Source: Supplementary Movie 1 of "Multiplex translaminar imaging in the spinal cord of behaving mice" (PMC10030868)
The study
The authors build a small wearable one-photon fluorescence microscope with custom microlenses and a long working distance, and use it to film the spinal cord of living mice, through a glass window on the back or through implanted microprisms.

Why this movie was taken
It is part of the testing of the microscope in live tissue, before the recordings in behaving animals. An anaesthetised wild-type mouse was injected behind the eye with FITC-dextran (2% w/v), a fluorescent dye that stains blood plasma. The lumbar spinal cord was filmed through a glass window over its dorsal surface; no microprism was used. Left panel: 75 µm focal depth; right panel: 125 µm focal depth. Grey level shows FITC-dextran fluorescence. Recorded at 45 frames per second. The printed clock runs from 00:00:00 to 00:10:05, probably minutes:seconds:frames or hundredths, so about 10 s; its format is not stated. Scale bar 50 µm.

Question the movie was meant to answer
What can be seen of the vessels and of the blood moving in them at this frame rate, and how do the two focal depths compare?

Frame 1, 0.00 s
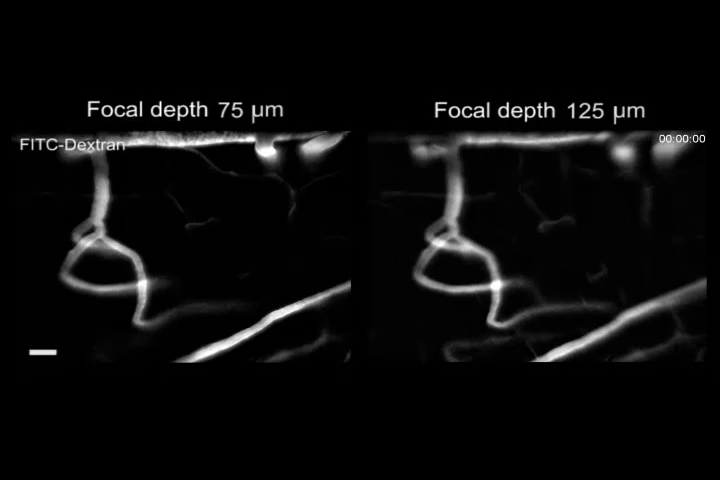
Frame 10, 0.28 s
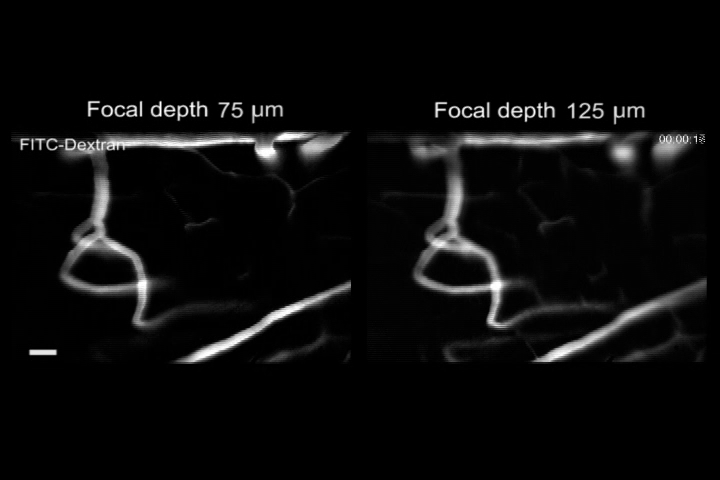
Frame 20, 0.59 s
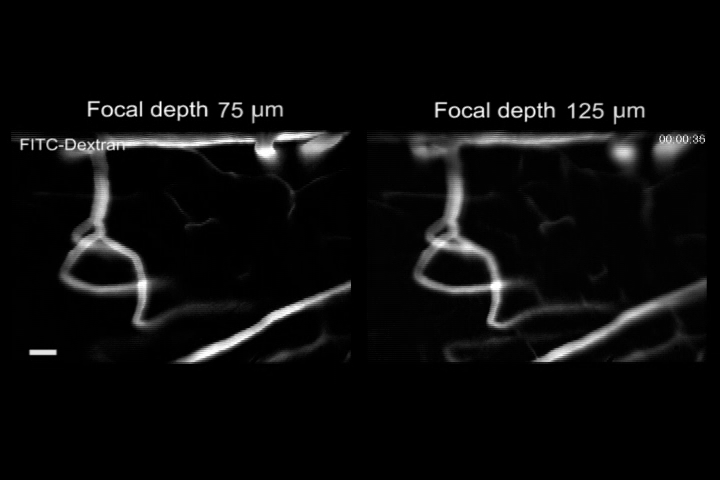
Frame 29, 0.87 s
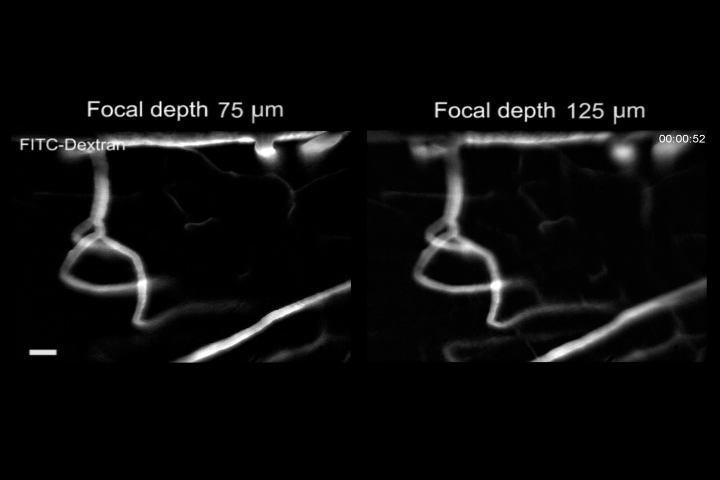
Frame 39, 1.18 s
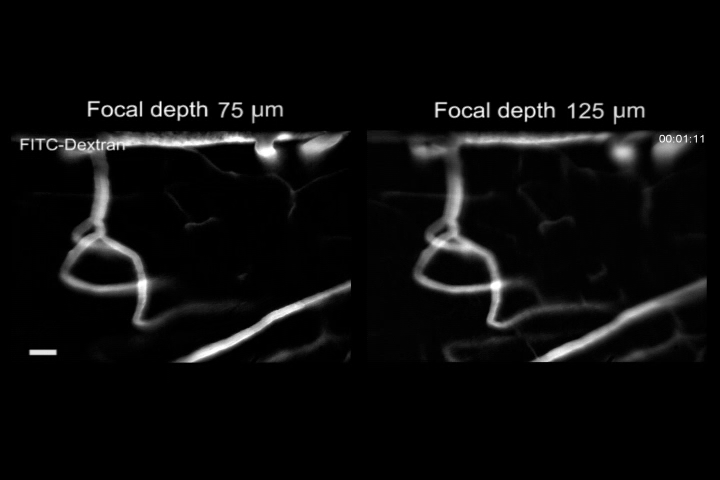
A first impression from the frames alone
The far stretch empties of bright blood much faster than it refills. Seen: the kymograph shows abrupt dimming near 0.98, 2.15, 3.3, 4.5, 5.7, 6.9, 8.0 and 9.1 s. Refilling is slower: bright only beside the bulb at 1.18 s, and a front reaching only part way at 7.11, 8.26 and 9.41 s. The notes put dimming at about 0.05 s and the refill front at about 0.2 mm/s over roughly 45 µm. Inference: if dimming is carried by flow, the far stretch is flushed outward several times faster during the reversal than while the bulb supplies it. This would separate suction or acceleration toward the far outlet from a simple stall or a push of blood back into the field. An overlying red-cell layer or a change in wall shape could also dim it quickly.

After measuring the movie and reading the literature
Spinal vessel: fast dimming front, slow refill front
In one surface vessel of one mouse's spinal cord, about every 1.2 seconds (8 of 8 events) a dimming front ran outward roughly five to six times faster than the bright blood later crept back, while blood in the neighbouring arm briefly ran backwards toward it.

Two limits come first. No respiration was recorded, so calling the rhythm breathing is inference. And the test for the proposed mechanism, seeing left-arm blood cross the bulb into the far stretch, failed: the signal advances only to the bulb's left part and is then lost, perhaps above the image edge.

A vessel runs along the top edge of the 75 µm field, partly cropped. A bright "bulb" divides it into a left arm and a short far stretch. Between events both arms carry blood away from the bulb. Every 1.12-1.22 s this is interrupted.

The reader's observation holds in part. At half-drop the darkening is later further from the bulb in 8 of 8 events, median 1.2 mm/s outward, against 0.19 mm/s for the returning bright front in 7 of 7 refills. A synthetic simultaneous dimming gives zero slope. The ratio is 5.3-6.2 for thresholds up to 50%, but the direction is kept in only 7 and 6 of 8 events at 65 and 75%, so the first darkening is nearly simultaneous in some events. The file gives about one independent image per 31 ms, so the fast front spans two images. Nor does each point empty faster than it refills: at the outer end the fall to the minimum takes 4-10 frames and the rise 3-7. "Much faster" applies to the spread of the first, partial dimming.

Left of the bulb, flow reverses toward it in the same frames in 8 of 8 events; the same measure reads rightward in 5 of 175 other windows. Bright blood curls up the bulb's left side in the two events viewed. The bulb stays constant and the image shifts by at most 0.15 px, which argues against focus or motion. The visible width of the far stretch does shrink by about one row; with the upper wall out of frame, narrowing or a shifting cell layer remains possible.

The best account, about 65%, is that reversed left-arm blood, dimmer and probably richer in red cells, displaces the bright stream outward; diverted bulb supply is the main rival. The reversal speed, 0.3-0.6 mm/s, is lower than the front's, which counts against it unless the far arm is narrower. Suction at the outlet cannot be told from a push in the left arm.

The paper uses the movie to show frame rate, and its figure is a one-second average. The nearest paper opened measures spinal vessel speeds without a cyclic reversal in the passages read. What is left as new is one junction in one animal.

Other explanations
1. Suction at the far outlet versus a push from the left arm: not separable; about even within the favoured model.
2. Bulb supply cut off or diverted while the stretch drains: about 15%. For: the near-bulb end dims first, and no left-arm blood is seen crossing. Against: drainage at the resting speed would be too slow for the 1.2 mm/s front.
3. Local narrowing or a red-cell layer sliding over the lumen: about 12%. For: visible width shrinks by about 1.2 rows, and early darkening is near simultaneous in some events. Against: lower edge moves at most 0.24 row, half-drop ordered outward 8/8. The width change may itself be brightness redistribution, and the upper wall is out of frame.
4. Blood returning from the far outlet: predicts an inward half-drop front; 0/8. Under 4%.
5. Focus or tissue movement: shift at most 0.15 px, bulb flat 8/8. About 3%.
6. Interlace artefact: affects exact speed, not direction at half-drop; synthetic null is zero. Under 2%.

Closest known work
Nearest opened: PMC11014502 (by keyword). Three-photon imaging of mouse spinal vessels with FITC-dextran, red-cell speeds from arterioles to dorsal venules, breathing held near 1 Hz. Same tissue and dye; no cyclic reversal or moving front in the passages read. Left as new: an event-locked reversal beside a junction with unequal dimming and refill fronts, in one vessel.
PMC3330793 (not available; title from the reference list): cardiac- and respiration-dependent flow in mouse cortical vessels. Same general kind; could contain reversals, not checked.
PMC8822685 (opened by keyword): intrathoracic pressure drives spinal CSF tracer movement in rats; epidural veins exposed to that pressure. Supports the mechanism, does not measure surface-vessel blood.
PMC12822393 (opened by keyword): anaesthesia raises cortical flow pulsatility in mice; no reversal in passages read.
PMC9005710 (opened by keyword): breathing as a motion artefact only.
PMC5884798 (abstract only): breathing-driven human spinal CSF flow.

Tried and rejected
Threefold field reconstruction treated as 45 Hz: 1.25 and 0.17 mm/s, dropped because one field in three is mostly a repeat. Texture correlation inside the far stretch during events: dominated by the dimming. 125 µm panel for front speed: too blurred. Strip over the bulb to catch left blood crossing: nothing seen past about x=260. Thresholds of 65 and 75%: front direction lost in 1/8 and 2/8. Local fall versus rise time: no advantage for emptying at the outer end. Ten literature searches: no report of breath-locked reversal in rodent spinal surface vessels.

